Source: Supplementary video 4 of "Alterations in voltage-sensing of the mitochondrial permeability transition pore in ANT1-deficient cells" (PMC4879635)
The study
The authors use cultured human skin fibroblasts from a patient lacking the mitochondrial ADP/ATP carrier ANT1, her heterozygous mother and healthy donors, plus C2C12 myotubes, to test whether ANT1 affects opening of the mitochondrial permeability transition pore under calcium overload or oxidant.

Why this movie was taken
It is an example of the cobalt-calcein method, used because it labels the mitochondria of all cells, not only the few that can be transfected. The file is not labelled; by order in the text it should be control (healthy donor) fibroblasts with glucose, given the calcium ionophore calcimycin (2 µM) in Mg2+-free, Ca2+-containing medium. Cells were loaded with 50 nM calcein-AM; 1 mM cobalt quenches calcein in the cytoplasm, so the remaining signal (greyscale) should mark mitochondria. Single panel, widefield epifluorescence, 60x oil lens, 34 °C, mean projections of 5 planes 1.6 µm apart. Experiments ran up to 4 h; the frame interval, the frame of calcimycin addition and a scale bar are not given.

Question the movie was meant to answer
Do the shape and brightness of calcein-labelled mitochondria change after calcimycin, when, and in which cells?

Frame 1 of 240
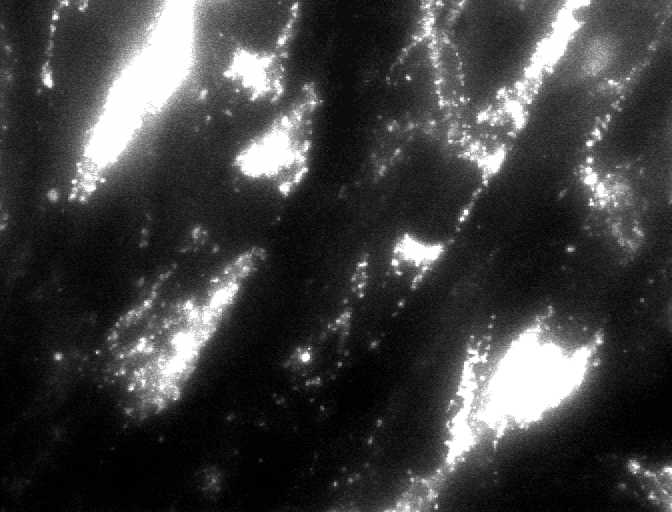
These fibroblasts, probably from a healthy donor, hold calcein in the mitochondrial matrix behind an inner membrane that normally blocks both calcein and cobalt. Esterases trap the dye in cytosol and matrix alike, and cobalt then quenches the cytosolic share. Calcimycin will carry Ca2+ into the cells and on into their mitochondria. In other cells, matrix overload, especially with oxidant stress, opens the permeability transition pore, so the matrix swells and loses calcein or admits cobalt. One caution matters throughout: in cardiomyocytes calcimycin dimmed calcein in all cells at once, without depolarisation or cyclophilin D, apparently by carrying cobalt itself across the inner membrane (PMC5487341). Dimming alone therefore need not mean pore opening.

At the start, many mitochondria still retain calcein, so their inner membranes are probably intact. They lie as separate grains, crowded in the cell bodies and strung in single file along thin processes, probably on microtubules. Few long threads are resolved, so the network may already be fragmented, although blur could hide connections, and some grains could be lysosomes or other vesicles. Cells differ greatly: some show faint, sparse grains, while two bodies are saturated and hazy, from dense mitochondria, heavy loading or incomplete cytosolic quenching, so early losses there could go unseen. Whether calcimycin is already present cannot be told from this frame.

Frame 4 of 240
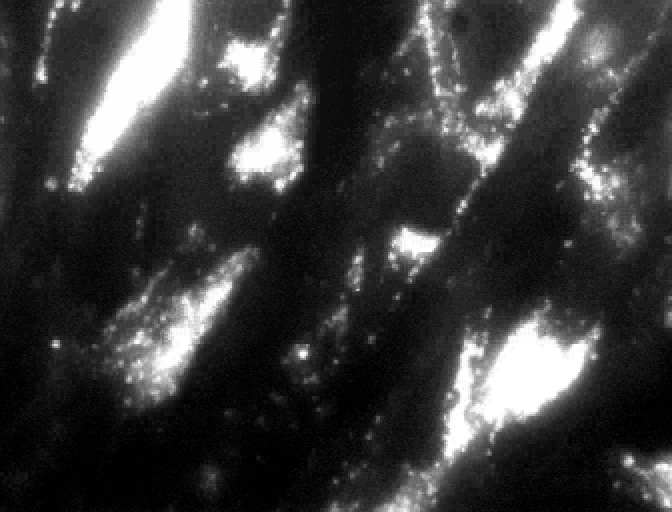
The mitochondria keep their calcein over these first frames, so their inner membranes probably remain a barrier to both dye and cobalt. The grains stay crowded in the same cell bodies and lined up along the same thin processes. No cell loses its signal, and the dimly loaded cells, where a loss would show most easily, still have theirs. If calcimycin is already present, any matrix Ca2+ rise has not yet caused a visible release of calcein; brief, low-conductance pore openings could pass unnoticed, because calcein may not escape through them.

The cell layer is on the move. Most cells travel together, as stage drift or a pull on the whole layer would make them, but the lower-left fibroblast does not move rigidly: the lower end of its mitochondrial population travels while the upper end lags, bringing the two about 4% closer. That could be the first sign of contraction or of loosening adhesions. Individual mitochondria show no convincing change of shape; chains that look smoother have not necessarily fused or swollen, since compression and perhaps focus cost detail. The two saturated cells remain uninformative about small losses.

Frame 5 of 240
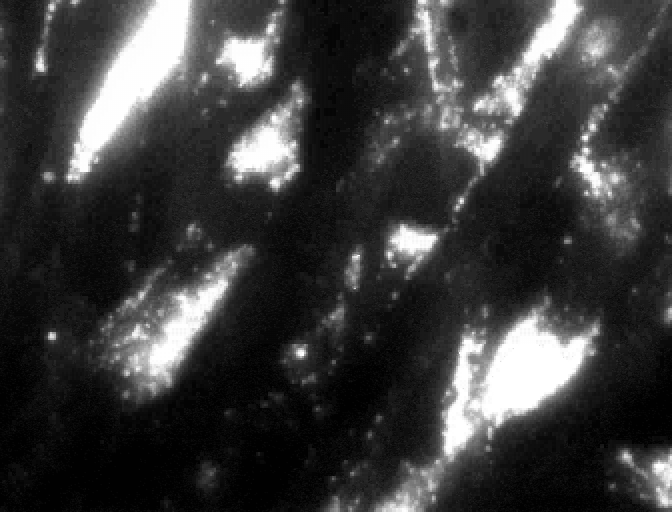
The mitochondria still hold their calcein in every cell that can be judged, so nothing here suggests sustained, high-conductance pore opening. The faint grains between the cell bodies, which should reveal a loss soonest, persist one for one. The grains at the tip of the large saturated cell also keep their signal, though its interior remains unreadable. Small differences in brightness between grains are no larger than focus flicker. No swelling is evident, and a thread-like stretch along the edge of the lower-left cell persists, so some mitochondria may still be elongated or lie end to end.

Cells on the left move roughly twice as far as those on the right, so the layer is being strained rather than carried along as one piece. In the lower-left fibroblast the two ends of the mitochondrial population close by a further 3% or so, while the triangular cell above it travels without shortening. Actomyosin tension, which raised cytosolic Ca2+ can increase in fibroblasts, would do this, but so would recoil from weakened adhesions; neither shows that calcimycin has acted.

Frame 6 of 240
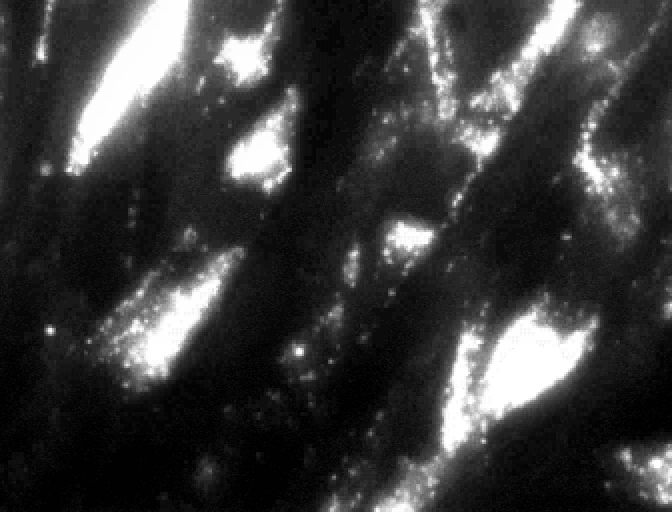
The lower-left fibroblast is probably contracting. Both ends of its mitochondrial population draw toward the middle, shortening it along the cell's long axis by roughly a tenth in this one interval, and the central mass becomes more tightly packed. The neighbouring triangular cell also begins to draw in at its upper tip, by about 3%, while cells on the right shift a shorter distance, largely together. Drift or rigid rotation cannot explain opposite ends converging. Calcimycin-driven Ca2+ entry could do this by activating myosin through calmodulin and myosin light-chain kinase, but adhesions weakened in Mg2+-free medium could also let cells recoil. Because only mitochondria are labelled, they might instead be withdrawing inside cells whose edges stay put.

The mitochondria still hold their calcein, including the faint grains between cells, so sustained pore opening is not evident. The brighter core probably reflects crowding and overlap rather than more dye, because the cell's total signal hardly changes, although saturation could hide a small loss. Individual grains show no clear swelling.

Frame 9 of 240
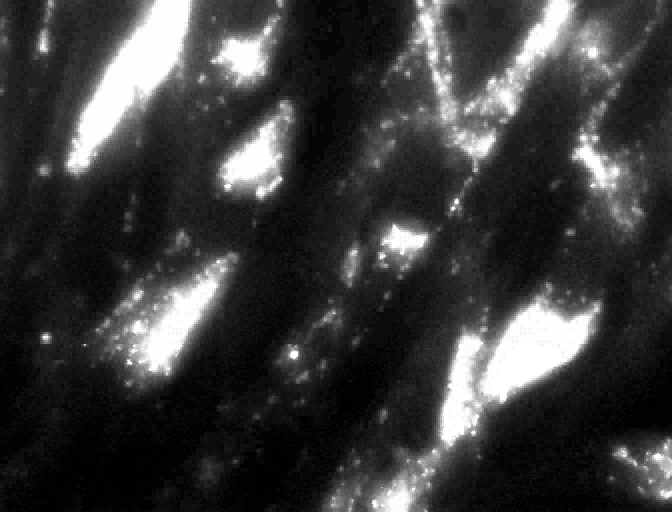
The contraction-like behaviour now reaches the right side, where cells had moved without much shortening. In the slender fibroblast beside the large saturated one, both ends of the mitochondrial mass draw inward by roughly a tenth of its length, and separate grains become a nearly solid bright column. The triangular cell's upper tip keeps retracting, and the lower-left cell shortens by a smaller step, nearly all of it at the start, so its early withdrawal has slowed. The large saturated cell shifts upward almost unchanged in shape, probably pulled by neighbours or a strained substrate rather than shortening itself. Staggered timing fits uneven Ca2+ entry and myosin activation, but also adhesions failing cell by cell; without labelled edges, inward transport of mitochondria remains possible.

Mitochondria still retain calcein: faint grains between cells persist, giving no sign of sustained pore opening. The slender cell's brightening is probably crowding and thickening, not dye gain, since its total signal stays level. Some grains look rounder and crisper, but sharpening across the whole field makes swelling or fragmentation unproven.

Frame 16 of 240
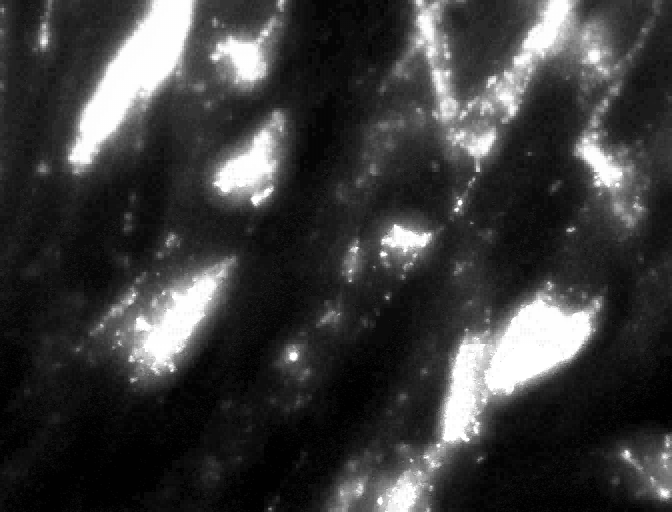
Contraction-like shortening has mostly slowed, and mitochondria are now rearranging inside the cells. The slender fibroblast and the lower-left cell keep nearly the same length, while the triangular cell draws in only a little more at its upper tip, as expected if tension has reached a new balance or weak adhesions have finished recoiling.

In the triangular cell, grains at the lower edge gather over several frames into a compact, rod-like piece separating from the main mass. In the lower-left cell, scattered grains along one flank now lie more in a row. Withdrawal of surrounding cytoplasm or alignment along the cytoskeleton could explain both; neither proves fusion.

Most mitochondria retain calcein. One isolated grain at the far left disappears abruptly, but a vesicle or loose particle leaving focus is as plausible as permeabilisation. Faint grains in the central cells look dimmer and hazier, but blur prevents calling this dye loss. There is still no convincing cell-wide pore opening or swelling.

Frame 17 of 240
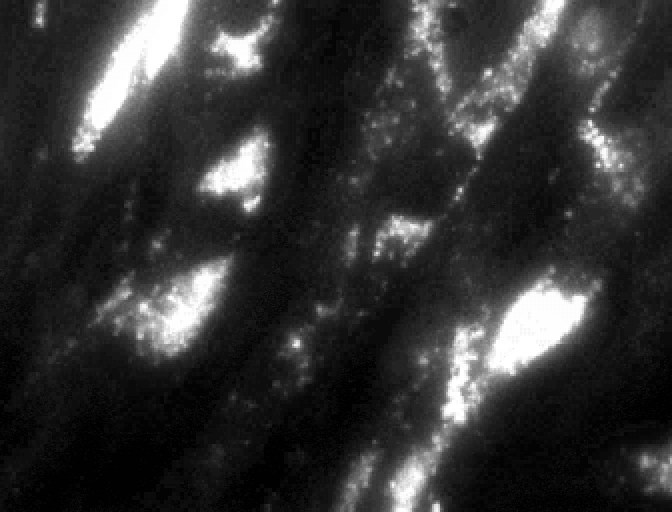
The mitochondria of most fibroblasts abruptly give less signal, and cells shorten by a jump in the same single interval. Where saturation does not hide it, signal drops by some 15 to 30%: in the slender fibroblast, the small central cell and the lower-left cell, the solid mass gives way to separate grains. Most cells travel together, but the triangular cell's mitochondrial mass shortens by about a tenth and the lower-left cell's by about 6%, more than in the previous several intervals combined. Either contraction or recoil is suddenly renewed, or the recording paused, perhaps for an addition, and skipped part of it.

A new focal or exposure setting would explain a drop in nearly every cell. So would cobalt entering all mitochondria at once on calcimycin, as reported in cardiomyocytes without pore opening (PMC5487341), or partial calcein loss. Unlinked cells opening their pores within one interval is less likely. Discrete grains persist in the dimmed cells, so many inner membranes probably still hold dye. The large cell stays saturated and cannot report a modest loss. The upper-left saturated mass now shows a dark cleft, so it may be two adjoining cells. The slender cell's solid column may largely have been saturation or blur. Swelling is not resolved.

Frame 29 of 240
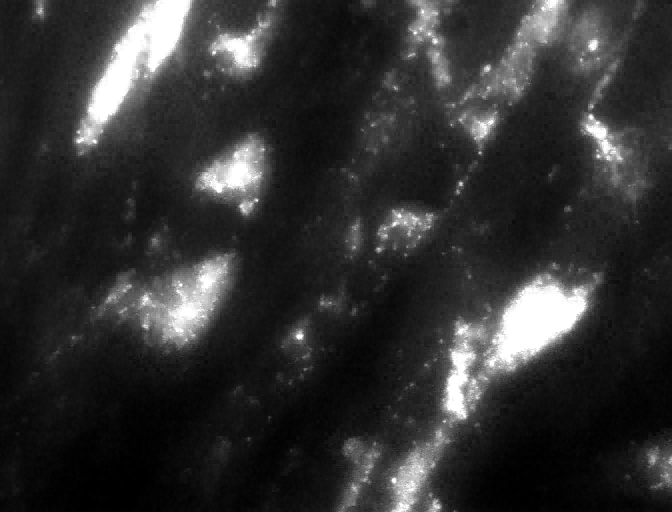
The fibroblasts lose about a tenth to a sixth of their calcein signal, gradually and in nearly every cell that can report it. In the two arms of the V-shaped group, distinct grains give way to a smoother haze with a few sharp points, and the triangular and lower-left cells dim around brighter cores. Partial leakage into incompletely quenched cytosol would fit, but so would bleaching, further cobalt entry or changing focus.

Focus is certainly shifting. The right-hand fibroblast first shows a row of plump, separate beads, including one large oval one, which then blurs into a compact bright patch; the slender cell regains a nearly solid column; and in the hazy cell at upper right one bright spot, a mitochondrion or a lysosome, emerges. The small central cell keeps separate grains. Opposite changes in different cells make a tilted or drifting focal plane a better explanation than permeabilisation, and the plump beads, already present, cannot be called newly swollen.

Shortening has slowed but not stopped: the triangular cell's upper tip keeps drawing in, making its mass about 5% shorter, and the lower edge of the lower-left cell's mass creeps inward. Swelling remains unproven.

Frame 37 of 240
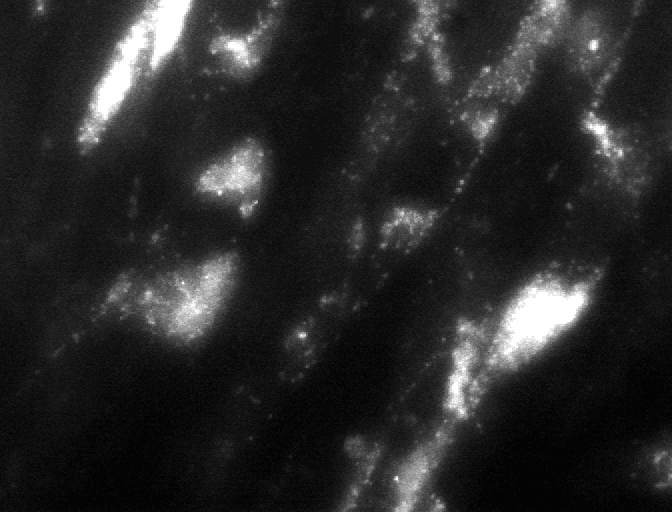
The fibroblasts lose calcein signal steadily and almost everywhere: every cell that is not saturated drops by about a fifth over this short interval. The bright cores of the triangular and lower-left cells fade step by step, the saturated areas of the brightest cells shrink with them, and the surrounding haze fades too. A loss so evenly shared fits bleaching, continued quenching of cytosolic dye, or cobalt carried into all mitochondria by the ionophore better than pore opening, which should erase grains at different times in different cells. A slow matrix leak could add to it, and a lamp or focus change cannot be excluded.

Grains persist. In both arms of the V-shaped group they are distinct again, so compression or focus had hidden them and the earlier suggestion of calcein loss there was probably wrong. The small central cell also keeps its grains, dimmer than before. The lower-left cell still shows haze around its points, so a partial leak there remains possible.

The mitochondrial masses nearly hold their positions, but the lower edge of the lower-left cell's mass is still creeping inward and sideways, so that cell is slowly rounding. No swelling is resolved. The upper-left mass is now more clearly split, supporting two adjoining cells.

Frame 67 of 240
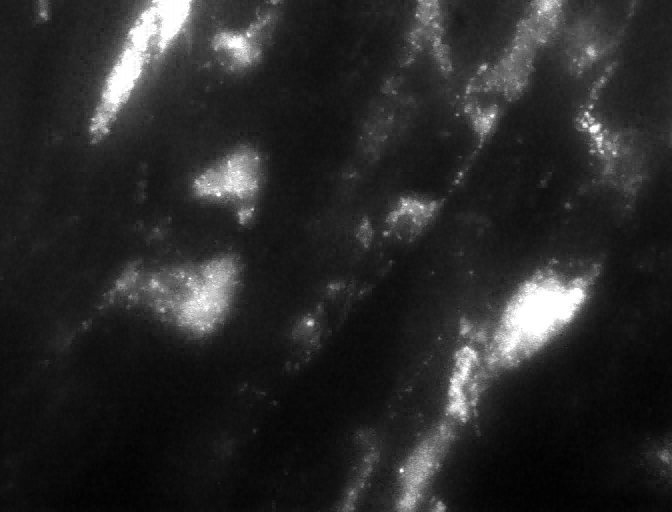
The fibroblasts' mitochondria go through a change of focus rather than a change of state. Early in the interval nearly every cell dims in one step, the slender cell most, by about a quarter. As its solid column resolves into short strands and a loop, the right-hand fibroblast's bright patch turns hazy and the upper-right spot vanishes. Over the following frames all three drift back: the column thickens, the spot returns, and the patch resolves into separate, plump beads. These lie in the arrangement they had before they blurred earlier, so they need not have rounded up or swollen now, and a spot that returns was not permeabilised.

Outside that step, signal hardly falls: most cells end within about a tenth of where they began, so bleaching or residual quenching has slowed. The lower-left cell's flank grains become more diffuse without a sharp drop, leaving leakage and blur inseparable.

The triangular and lower-left cells are slowly drawing together. The first moves down as a unit with its detached cluster, while the second moves up and away from its sparse flank. Contractile tension across a shared contact or substrate is a likely cause, though only mitochondria are labelled.

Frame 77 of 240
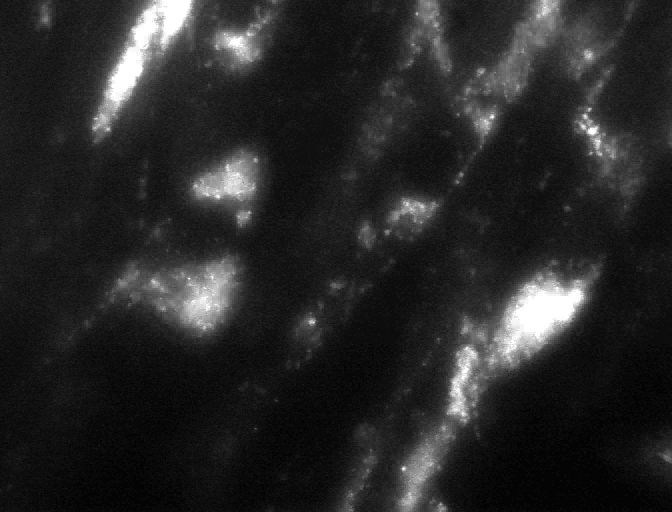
The fibroblasts change little: most mitochondria still retain calcein, so sustained high-conductance pore opening has not become evident in any cell that can be judged. The small central cell keeps its separate grains, the faint chain beside the triangular cell survives, and mitochondrial masses keep their outlines, apart from the triangular cell edging a little further toward the lower-left one.

The triangular cell's detached lower cluster becomes slightly more compact and more clearly separated from the main mass. Its mitochondria are probably being gathered along the cytoskeleton, or the cytoplasm between them is thinning; fission of a single mitochondrion is unlikely at this scale, and small focal changes could contribute.

In the right-hand fibroblast, the plump beads blur together and then resolve again in the same place. That reversibility again points to focus, which reveals or hides beads that hold their dye throughout. The lower-left cell's grains also remain visible through haze, giving no support for progressive leakage there. Swelling remains unproven.

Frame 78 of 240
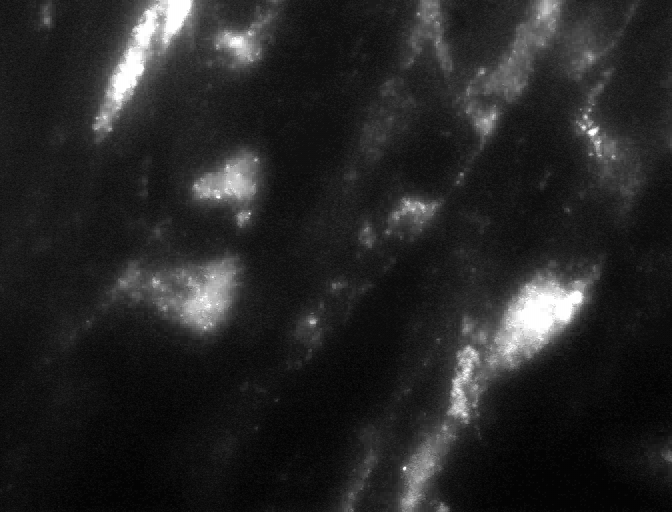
The fibroblasts all give slightly less signal over this single interval, by about 5 to 11%, while their grains stay in place. In the large saturated cell, a compact, rounded knob at its upper end, toward the thin process, now stands clear of the shrinking saturated area; its outline already bulged there before. A tight cluster of calcein-rich mitochondria, or a small membrane bleb holding incompletely quenched cytosolic dye, could form such a knob. Ca2+ overload can cause blebbing in other cells, but without a membrane label this is a guess.

The dimming is not good evidence of pore opening, because every cell shares it and the slender cell's column regains some of its strands as it dims, which fits a small focal change. The grains of the slender, triangular and small central cells persist in place, so most inner membranes probably still retain calcein. Neither swelling nor renewed shortening is evident.

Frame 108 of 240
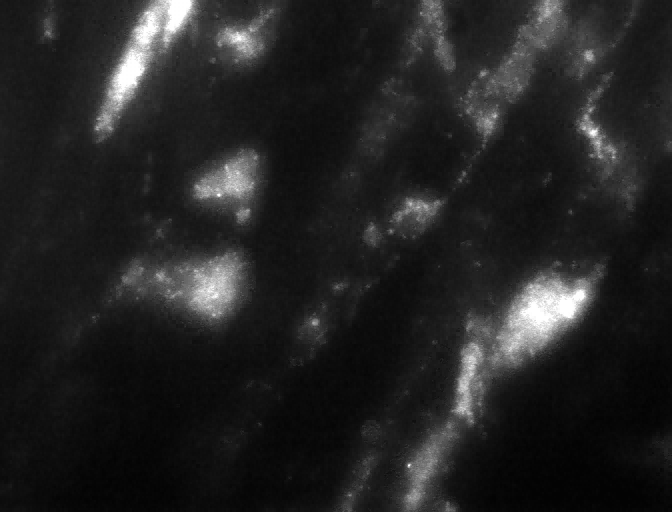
The fibroblasts' mitochondria still largely retain calcein, but the lower-left cell is slowly reorganising. Its mitochondrial mass draws into a rounder, hazier core whose lower edge moves up, making the mass nearly a tenth shorter, while the flank stays sparse. Residual actomyosin tension, cell rounding or inward transport of mitochondria could do this. The triangular cell barely changes outline, and its detached cluster persists. The cell in the lower right corner, which had been withdrawing toward the edge of the field, fades there to haze; leaving the field explains this as well as calcein loss.

The large saturated cell's brightest area shrinks gradually, consistent with slow bleaching, continued quenching or a small leak. Its knob persists, so there is no sign of a growing bleb. Grains soften in the slender cell and in the right-hand beaded cell, probably mainly through focus or compression, so neither swelling nor calcein release can be read from this.

A faint, rounded body shows again beside the lower process, where one had appeared and vanished earlier. It could be a bleb, a cell fragment or clustered vesicles at another depth, and is too large to call a swollen mitochondrion with confidence. No other cell shows an abrupt loss indicating sustained pore opening.

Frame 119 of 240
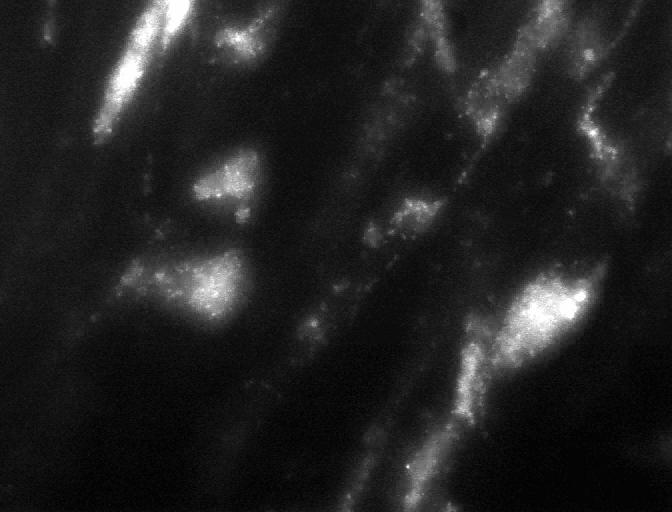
The fibroblasts stay close to a steady state, and their mitochondria still hold calcein, so no cell that can be judged shows sustained pore opening. Grains in the slender, triangular and small central cells keep their places, and the triangular cell's detached cluster persists, as does the faint chain toward the thin process. Mitochondrial masses keep their outlines, so the contraction-like shortening has not resumed.

In the lower-left cell, separate points show again within the core I called hazy. That haze was therefore probably focus or compression rather than dye leaking into the cytosol, and the cell's slow rounding does not visibly continue.

The large saturated cell's knob is distinct again, in the same place and at about the same size, which favours a stable cluster or bleb over a growing one. The cell's brightest area is slightly smaller, but most of that change comes at the start, together with the sharpening of detail, so it is weak evidence of a leak. The rounded body beside the lower process remains as a fainter patch without enlarging. Swelling is still unproven.

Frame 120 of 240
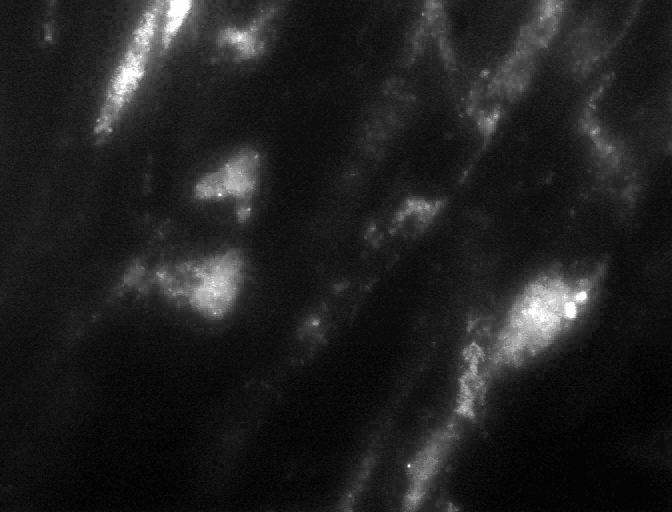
The fibroblasts give less signal all at once, by about 6 to 17%, but their mitochondria mostly keep calcein, so a focal change is likelier than synchronous pore opening. The same combination has occurred and reversed before: the slender cell's solid column resolves into grains and short, possibly looped strands, the right-hand chain blurs and dims, and the upper-right spot disappears, all within one interval. The small central cell also loses some of its lower grains. A refocus, perhaps at a pause, would do all this, and a small partial calcein loss remains possible.

In the large cell, falling saturation reveals textured mitochondria and two compact bodies, so the knob I described is only part of a pair already present. Both stay saturated while their surroundings dim. They are probably lysosomes, other vesicles or tight clusters rather than single swollen mitochondria.

The rounded body beside the lower process disappears too, as it had in the earlier step, so it probably lies at a different depth and is no sign of permeabilisation. No cell shortens.

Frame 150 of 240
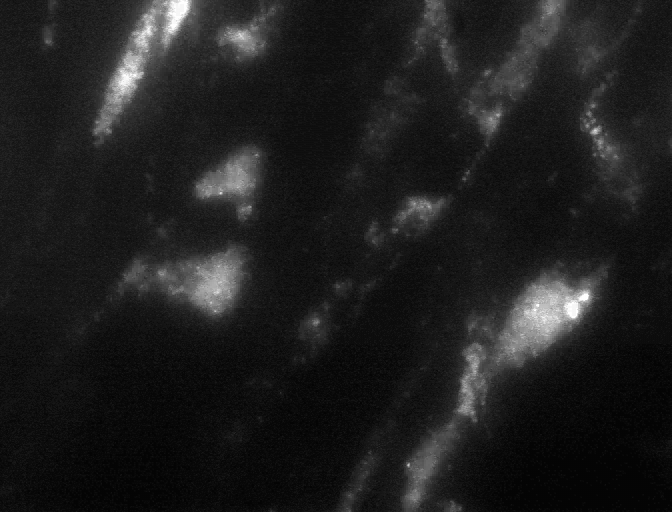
The fibroblasts' mitochondria go on holding calcein, and the abrupt dimming of the last note does not progress to wholesale release. Most cells stay at about the new, lower level, so a lasting focal or exposure change, or a small loss that then stopped, fits better than sustained high-conductance pore opening. Grains persist in the small central cell and along the thin process above it. In the right-hand chain, bright beads return, fade and return again in the same places. Those mitochondria had therefore not permanently lost their dye, and focus probably governs how many of them are visible.

The large cell's interior fades slightly, mostly early, through bleaching, further quenching or a minor leak. Its two compact bodies stay saturated and keep their positions; their apparent size fluctuates, so neither swelling nor bleb growth is shown. The slender cell's strands and loop survive but look smoother, which blur could explain. Cell-wide shortening has not resumed.

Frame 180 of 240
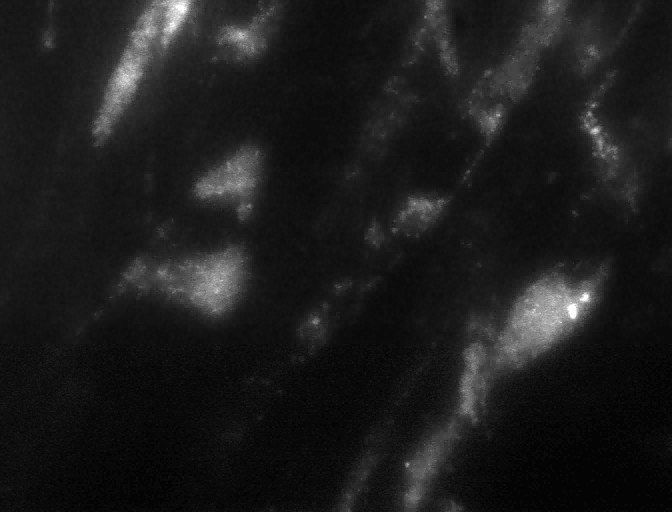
The fibroblasts' mitochondria fade together, with none of the cells that can be judged showing sustained, high-conductance pore opening. Every cell loses about a sixth to a quarter of its signal over this interval, including the small central cell, the right-hand chain and the triangular cell with its detached cluster, yet their grains stay in place. Mitochondrial masses also hold their outlines, so shortening has not resumed.

Such an evenly shared, gradual loss fits bleaching, continued cobalt quenching of leftover cytosolic dye, or cobalt carried slowly into all mitochondria by the ionophore. A slow matrix leak or low-level pore activity cannot be excluded, but should differ more between cells. The large cell's two compact bodies stay bright but look smaller by the end, probably because less of each is saturated rather than because they shrink; they show no swelling or bleb growth.

In the slender cell, the strands and loop merge into a smoother column without an abrupt loss of signal, while the right-hand beads stay crisp and the upper-right spot returns. Drifting focus explains this more simply than fusion, swelling or dye release.

